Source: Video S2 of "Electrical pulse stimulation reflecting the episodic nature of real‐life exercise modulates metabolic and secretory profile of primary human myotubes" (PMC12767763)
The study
The authors grow muscle cells from thigh muscle (vastus lateralis) biopsies of metabolically healthy men, differentiate them into myotubes, and stimulate them with electrical pulses through carbon electrodes for 24 h as a culture model of exercise. They compare a continuous protocol (1 Hz, 2 ms pulses) with an intermittent one, and with unstimulated control cells.

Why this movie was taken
It shows live differentiated myotubes under the intermittent protocol, in which 30 min periods at 5 Hz (4 ms pulses) alternate with 4 h periods at 0.2 Hz; each cycle ends with a 5 min rest. Single panel of transmitted-light imaging, apparently with no fluorescent marker; the black border is not part of the field. The companion Video S1 shows the continuous protocol. Not stated: which phase of the protocol was filmed, the donor, the day, the magnification, the frame interval and whether playback is in real time. No clock or scale bar is visible in the frames supplied.

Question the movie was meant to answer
Does the stimulation produce any visible response in the cultured myotubes, and if so, what kind, where and with what timing?

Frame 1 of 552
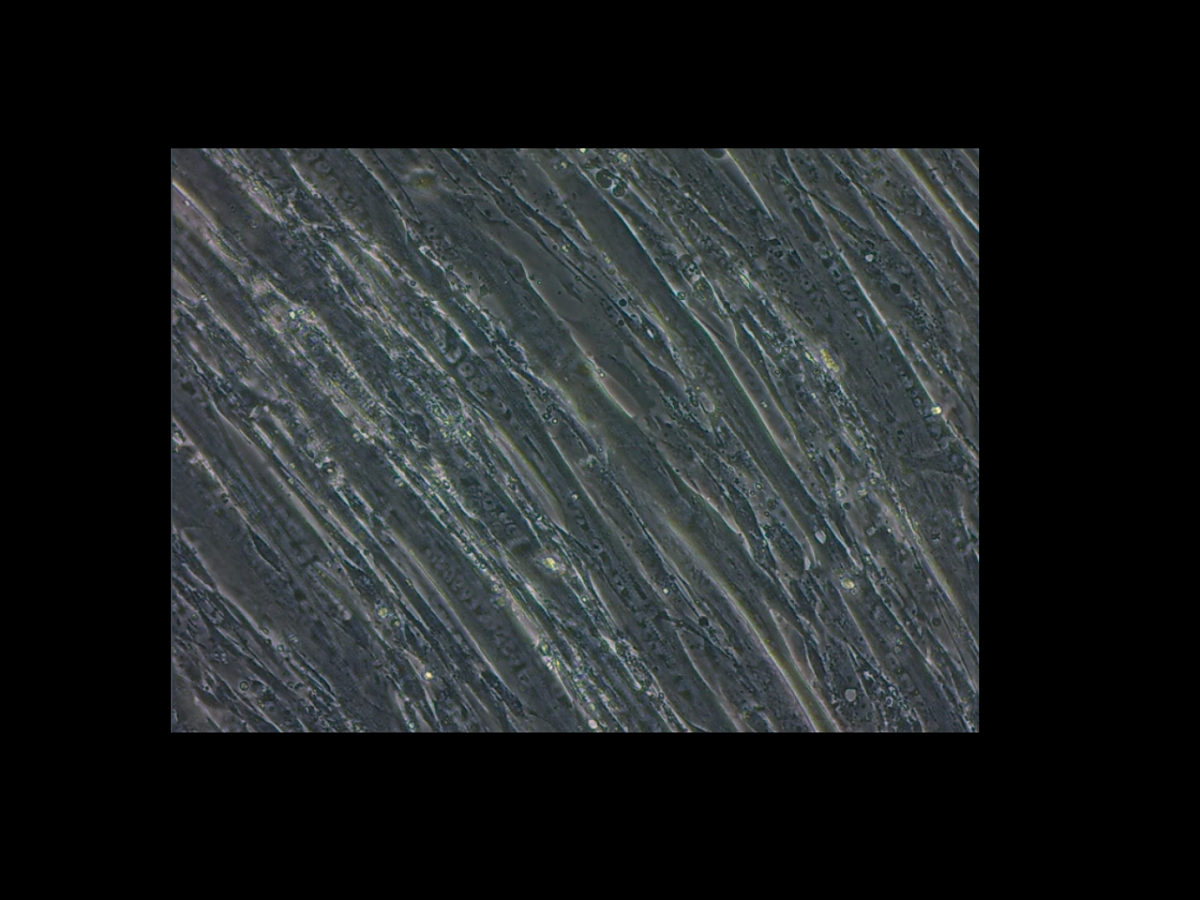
These are human skeletal myotubes, made when myoblasts grown from thigh muscle leave the cell cycle and fuse into long syncytia. The culture has differentiated well: broad, smooth myotubes run almost parallel in a dense sheet, several with rows of round nuclei sharing one cytoplasm. Thinner spindle-shaped cells, probably unfused myoblasts or fibroblasts, fill the gaps, with granules and round refractile bodies that could be lipid droplets, vacuoles or remnants of dead cells.

In muscle, a motor nerve depolarizes the membrane; the voltage sensor Cav1.1 then opens RyR1, calcium leaves the sarcoplasmic reticulum, and actin and myosin shorten the sarcomeres until SERCA pumps the calcium back. No nerve is present here, so the field between the carbon electrodes must depolarize the membrane directly. Whether a pulse becomes movement depends on how mature each myotube's calcium release and sarcomeres are; I cannot make out clear cross-striations, though this optical contrast at this scale could miss them.

One still cannot show whether any myotube is contracting or resting. The test is whether myotubes shorten repeatedly in step with the pulses, at 5 Hz or 0.2 Hz, and whether neighbours shorten themselves or are merely pulled through their attachments. Spontaneous twitching would be the main alternative.

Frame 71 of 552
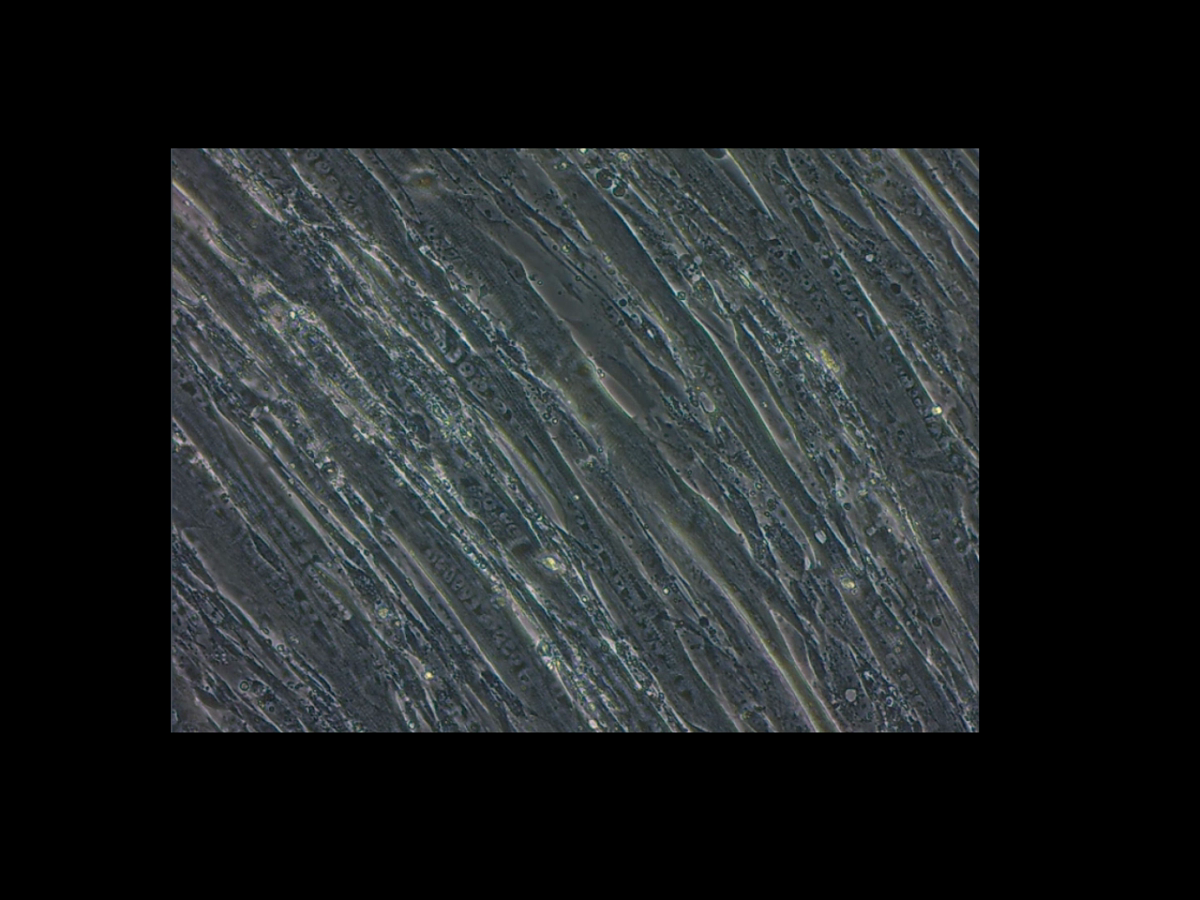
The myotubes show no clear contraction over this interval. Their borders, the rows of nuclei inside them and the granules between them keep the same positions, with no lasting shortening, bulging or pulling on neighbours. The sheet also stays attached, with no sign of myotubes retracting or rounding up.

This does not show that the cells are unresponsive. If playback is near real time at 25–30 frames per second, the interval lasts under 3 s, while pulses at 0.2 Hz come 5 s apart, so the myotubes may simply be relaxed between pulses, with calcium held in the sarcoplasmic reticulum. A brief twitch could also fall between the moments compared, and at 5 Hz such sparse views could repeatedly catch a similar phase of each cycle. A rest period, or myotubes too immature to couple depolarization to shortening, would look the same.

Fine texture in some broad myotubes now looks crisper, but overall sharpness changed too, so it is not evidence of sarcomeres forming.

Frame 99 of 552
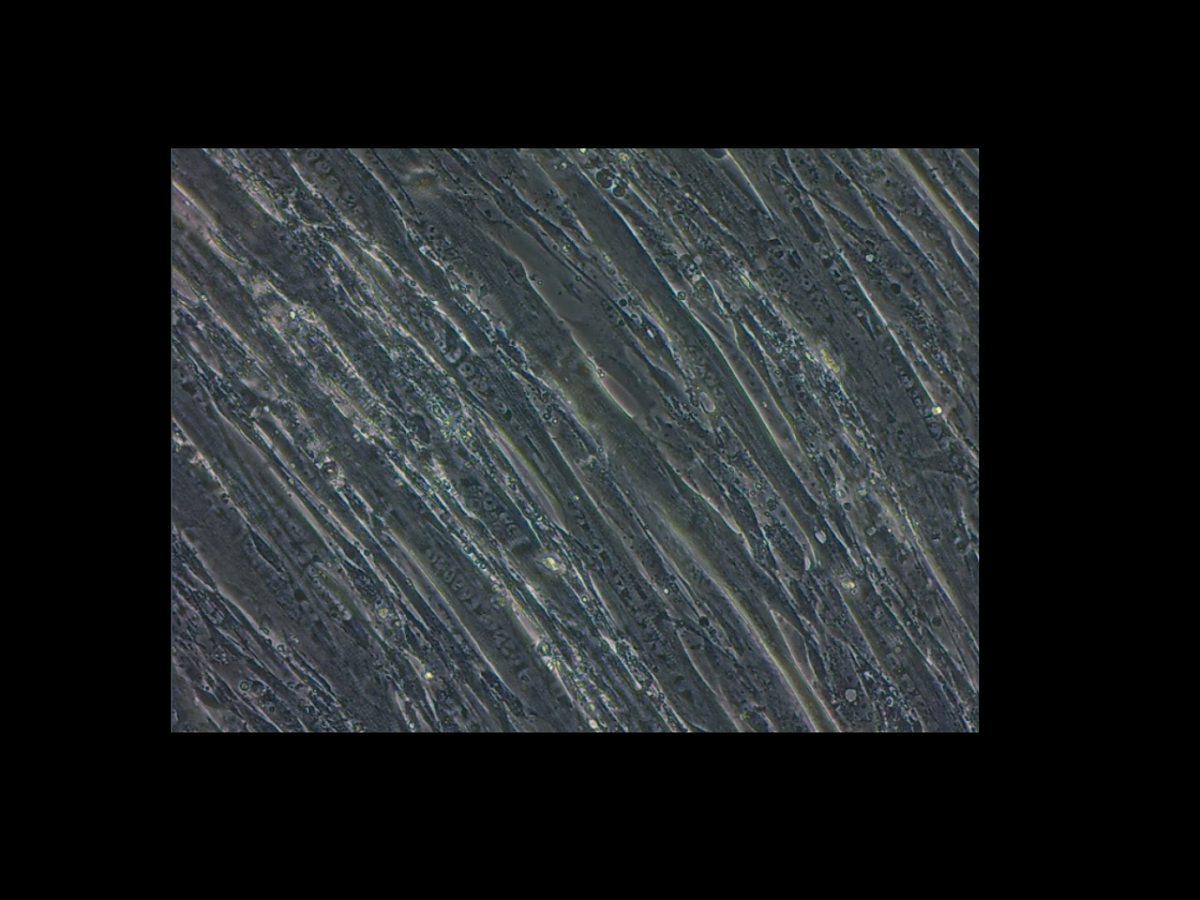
The myotubes still show no resolvable twitch. Even among the granule-rich myotubes, where any difference is greatest, the borders, nuclear rows and refractile bodies hold their places through the interval. The small differences there come without coordinated movement along a myotube's axis and are no larger than the flicker in image texture. Neighbouring cells are not dragged either, as they would be if one strongly attached myotube shortened.

This makes a large, sustained contraction unlikely here. At 5 Hz, twitches in human myotubes can be too slow to relax fully before the next pulse, so some shortening would probably persist between pulses; none is evident, though very small or brief twitches could be missed. If playback is near real time, the interval is only about 1 s, which fits easily within the 5 s gap at 0.2 Hz. A rest period or weak excitation–contraction coupling remains equally possible.

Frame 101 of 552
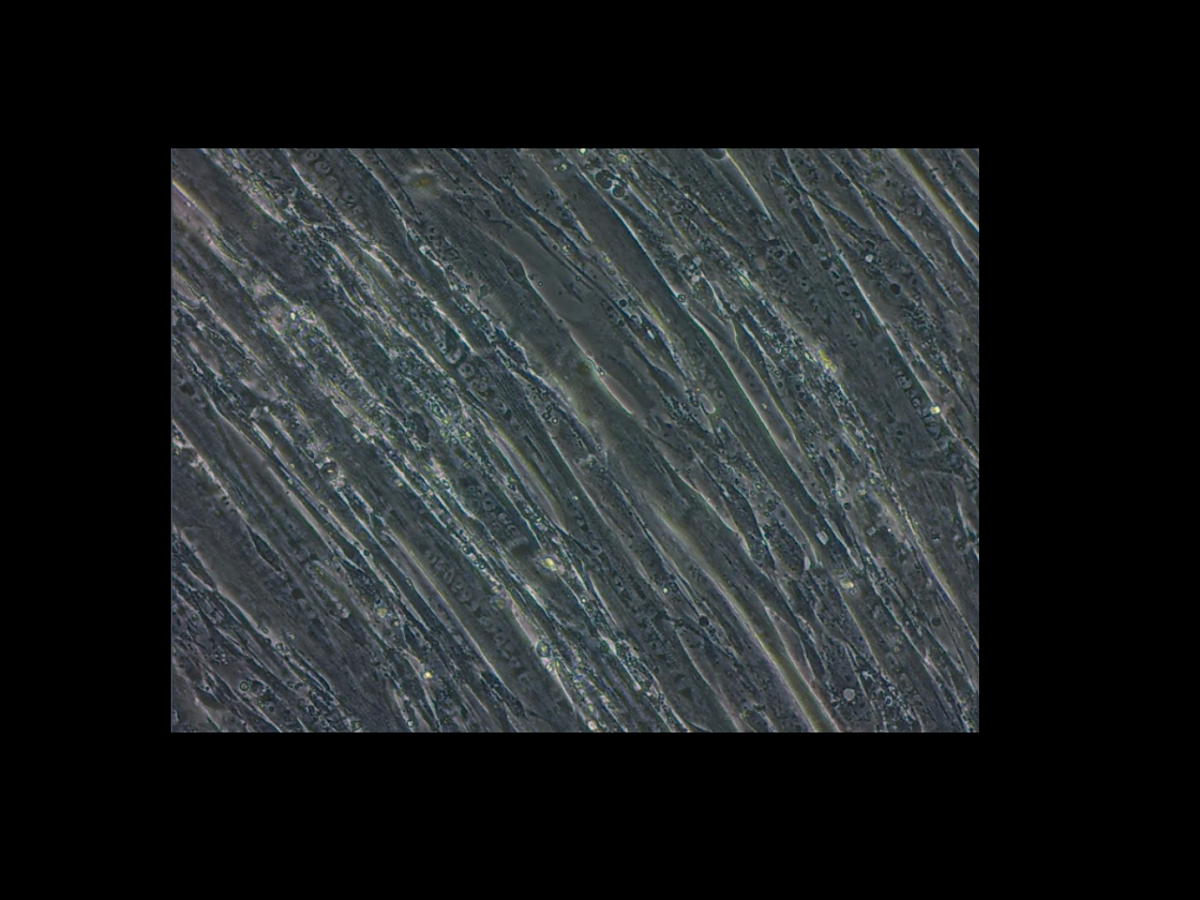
Several myotubes twitch at once. The broad central myotube moves most: its fast part jumps along the cell axis by roughly a third of a nuclear length, toward a neighbour's bright, lens-shaped margin, while granules just beside it barely move. In the same frame a second broad myotube, on the far side of the crowded, granule-rich bundle, shortens as its two ends move toward each other, by about 2% over the stretch that can be followed. Part of the crowded bundle and a myotube on the other side move the opposite way along the cell axis. Opposed directions with still regions between them rule out stage drift or a jolt to the dish.

The step is complete within one frame, roughly 1/30 s if playback is near real time, which suits calcium release and cross-bridge cycling, not crawling or remodelling. Starting together within a frame points to a shared trigger, as an electrical pulse would be, although no pulse is shown. Cells that move less may be contracting weakly or being tugged.

Relaxation has not been seen yet, and regular recurrence is still needed to separate pacing from a spontaneous event.

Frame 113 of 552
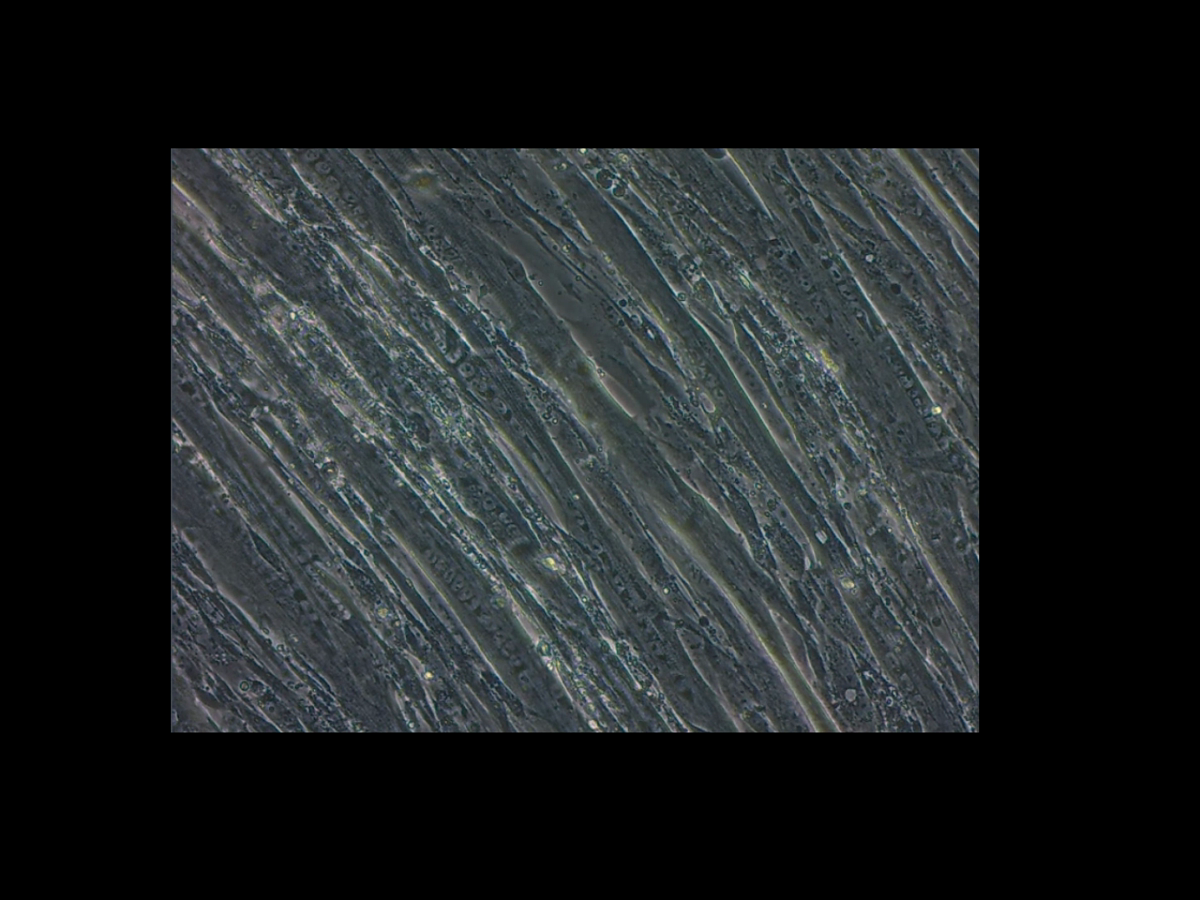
The myotubes hold their shortening briefly and then relax. The central myotube stays near its full displacement for about 0.2 s after the step, if playback is near real time, and then slides back toward its resting position; by the end of the interval its fast part has recovered about 80% of the movement. The second broad myotube and the crowded bundle return over the same frames, each reversing its own direction, and the neighbour's lens-shaped margin settles back too.

Half of the movement is undone about 0.35–0.4 s after the step. A shortening completed within one frame and a return that is roughly ten times slower are what a muscle twitch looks like: calcium release switches cross-bridges on almost at once, whereas relaxation waits for SERCA to remove calcium, for cross-bridges to detach and for stretched attachments to recoil. The reversal rules out shortening that is still developing.

Two 5 Hz pulses would fall in this interval, and neither brings a new step or interrupts the return. One event followed by relaxation therefore fits 0.2 Hz better, although a spontaneous twitch is still possible.

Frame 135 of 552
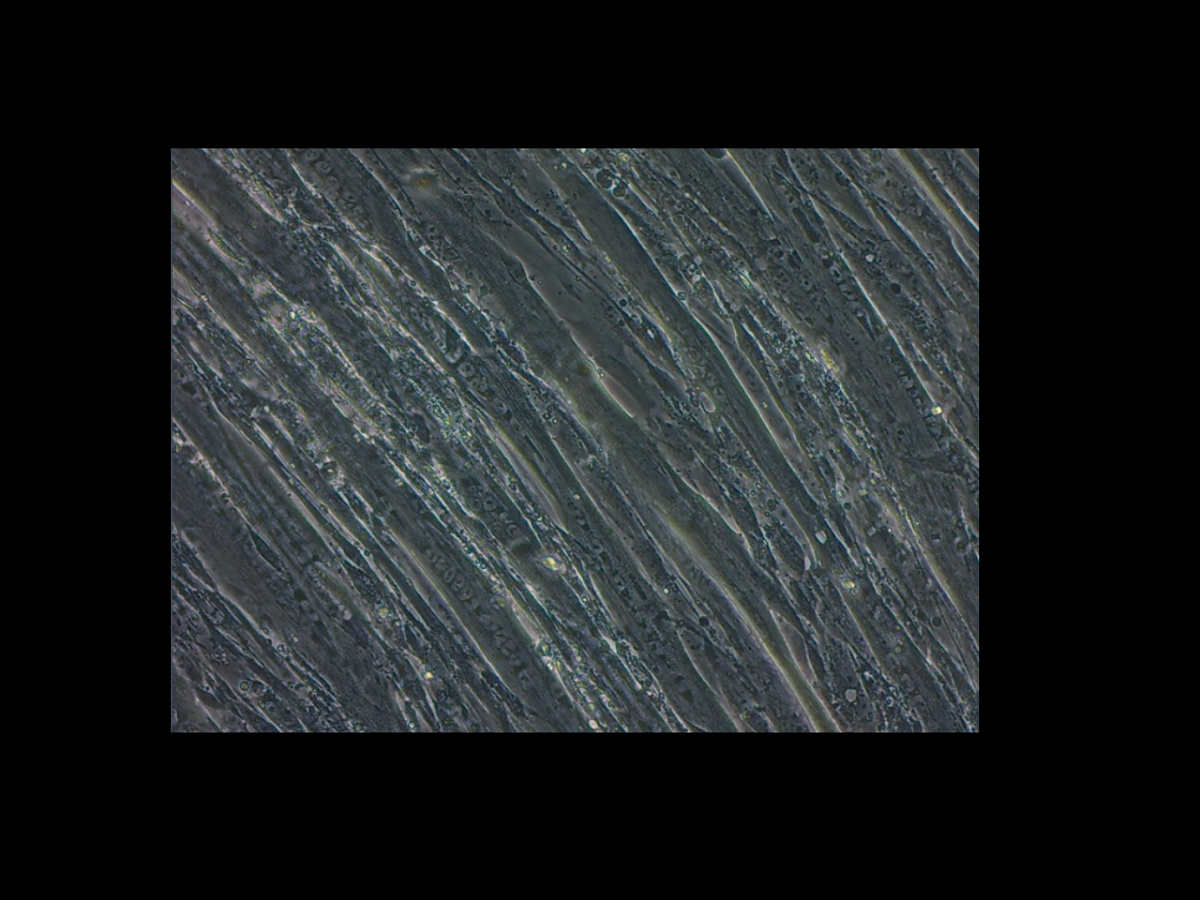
The myotubes finish relaxing, and no second twitch follows. At the start of the interval between about a fifth and two fifths of the displacement still remains, depending on the myotube; it shrinks steadily, so that by the end the central myotube's fast part is within about 5% of its resting position and other regions within roughly 5–25%. The second broad myotube, the crowded bundle and the lens-shaped margin settle in parallel, each back toward its own starting place.

This slow tail lasts longer than the main fall. The last calcium being cleared by SERCA could set its pace, but so could the viscoelastic recoil of attachments, matrix and cytoskeleton that the twitch stretched; movement alone cannot separate them.

If playback is near real time, about 0.7–0.9 s passed, enough for three or four pulses at 5 Hz. An uninterrupted return weakens 5 Hz pacing, unless most pulses fail to trigger the cells. One event followed by quiet fits 0.2 Hz, but also a spontaneous twitch; recurrence about 5 s after the first step would favour pacing.

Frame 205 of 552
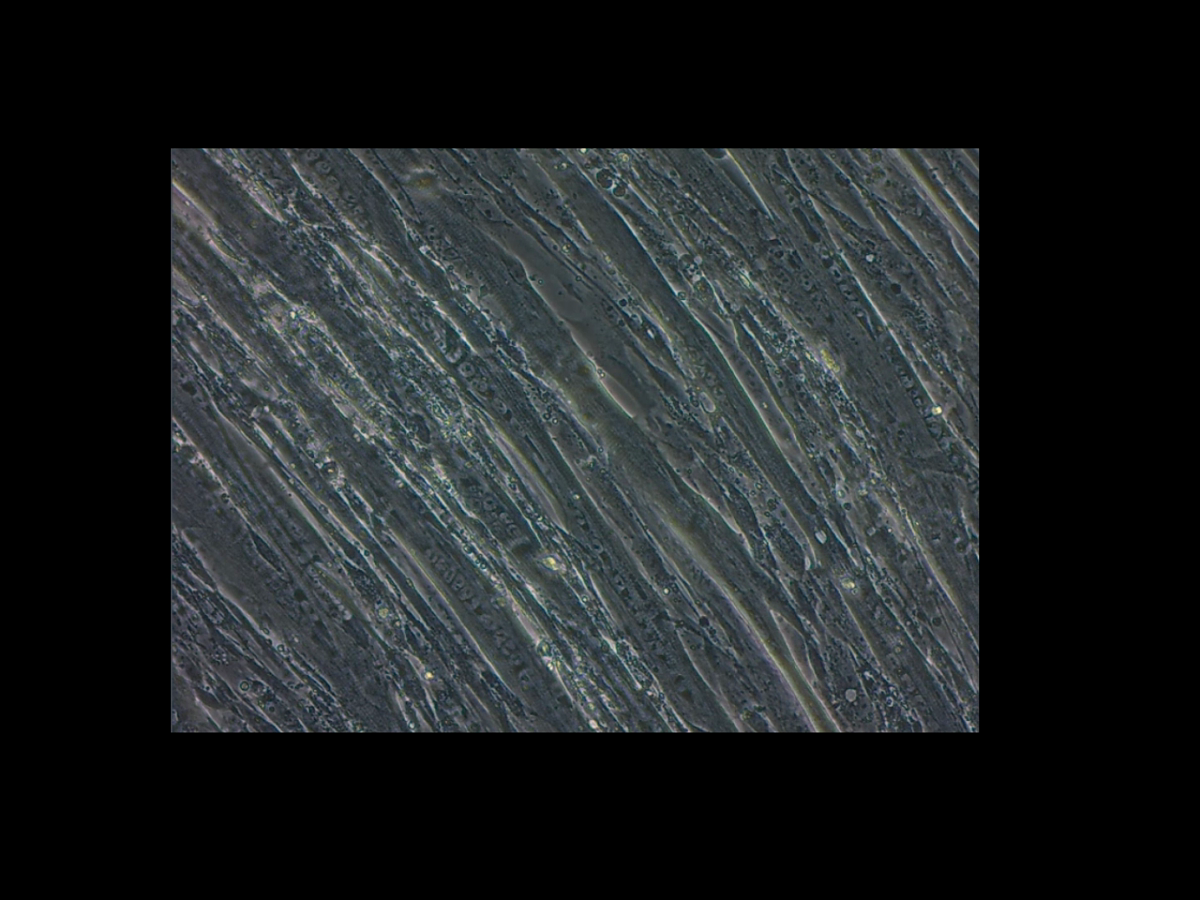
The myotubes remain mechanically quiet, with no sign of a second twitch. In the granule-rich bundles beside the central myotube, nuclear rows, slender cell borders and refractile bodies all keep their places. The central myotube also stays aligned with its neighbour's lens-shaped margin, so no shortening is building up and no neighbour is being dragged. Changes in fine texture are no larger than image flicker and do not indicate contraction.

The likely state is rest: calcium held in the sarcoplasmic reticulum by SERCA, few cross-bridges attached, and the sheet held by its adhesions. If playback is near real time, this lasts about 2.3–2.8 s and brings the time since the first step to roughly 3.5–4.2 s. That is still short of the 5 s gap at 0.2 Hz, so silence is compatible with that phase but does not confirm it. Sustained 5 Hz contraction looks less likely, although brief twitches between the moments compared could be missed, and the earlier event could have been spontaneous. On this timing, a paced twitch would be due around frames 226–251.

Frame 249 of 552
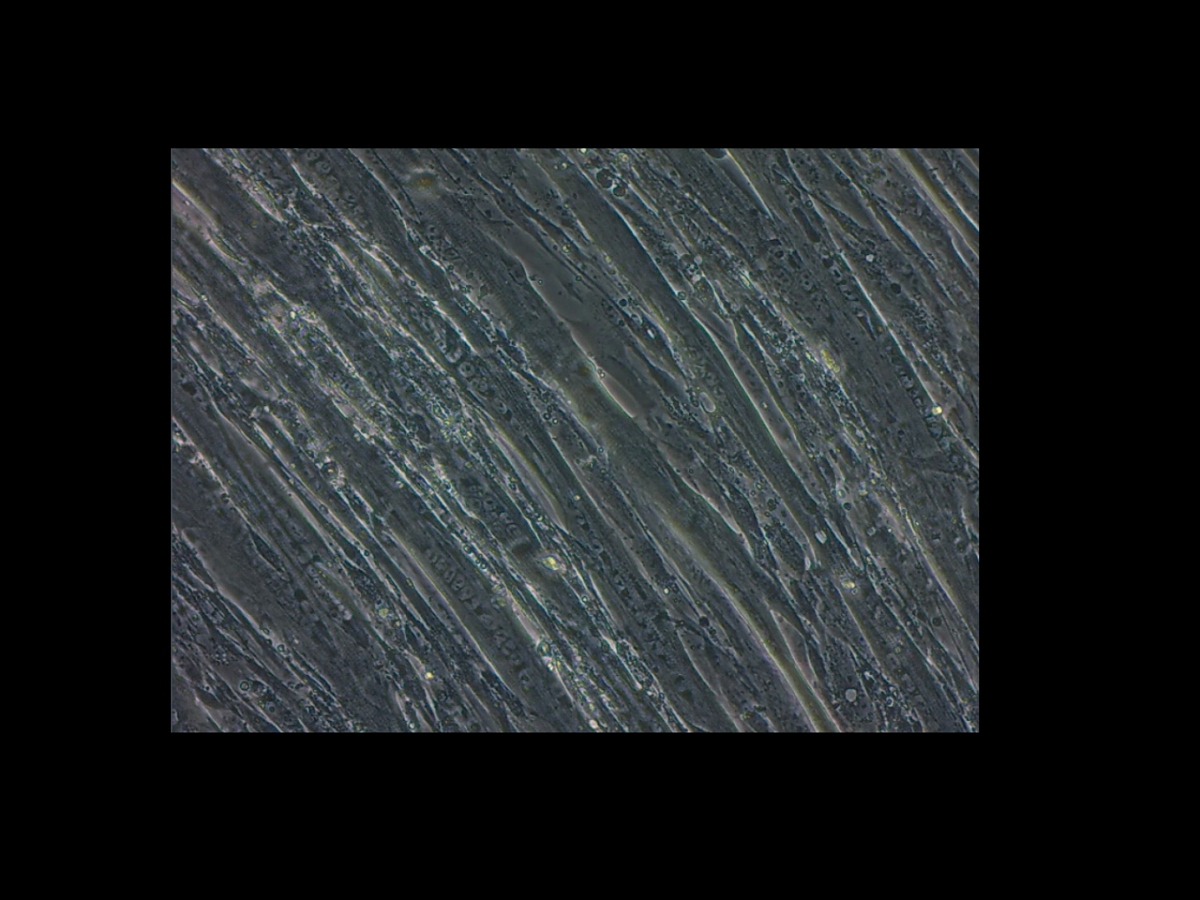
The myotubes stay at rest, and no second twitch appears by the end of this interval. The central myotube remains aligned with its neighbour's lens-shaped margin. In the crowded myotubes, rows of nuclei, borders and attached granules hold their positions, so nothing is shortening or being tugged. The slightly crisper texture at the end comes without displacement, so it does not signal contraction.

This silence begins to test the pacing idea. The earlier movement outlasted a dozen frames, so a repeat of that size would probably have been noticed. If playback is real time at 25 frames per second, a 0.2 Hz pulse was due near frame 226 and moved nothing visible: either that pulse failed to trigger the myotube, or the first twitch was spontaneous. At 30 frames per second, the next pulse is due only about two frames from now, so 0.2 Hz remains possible. Repeated strong contractions at 5 Hz look still less likely. The next few frames are therefore the most informative so far.

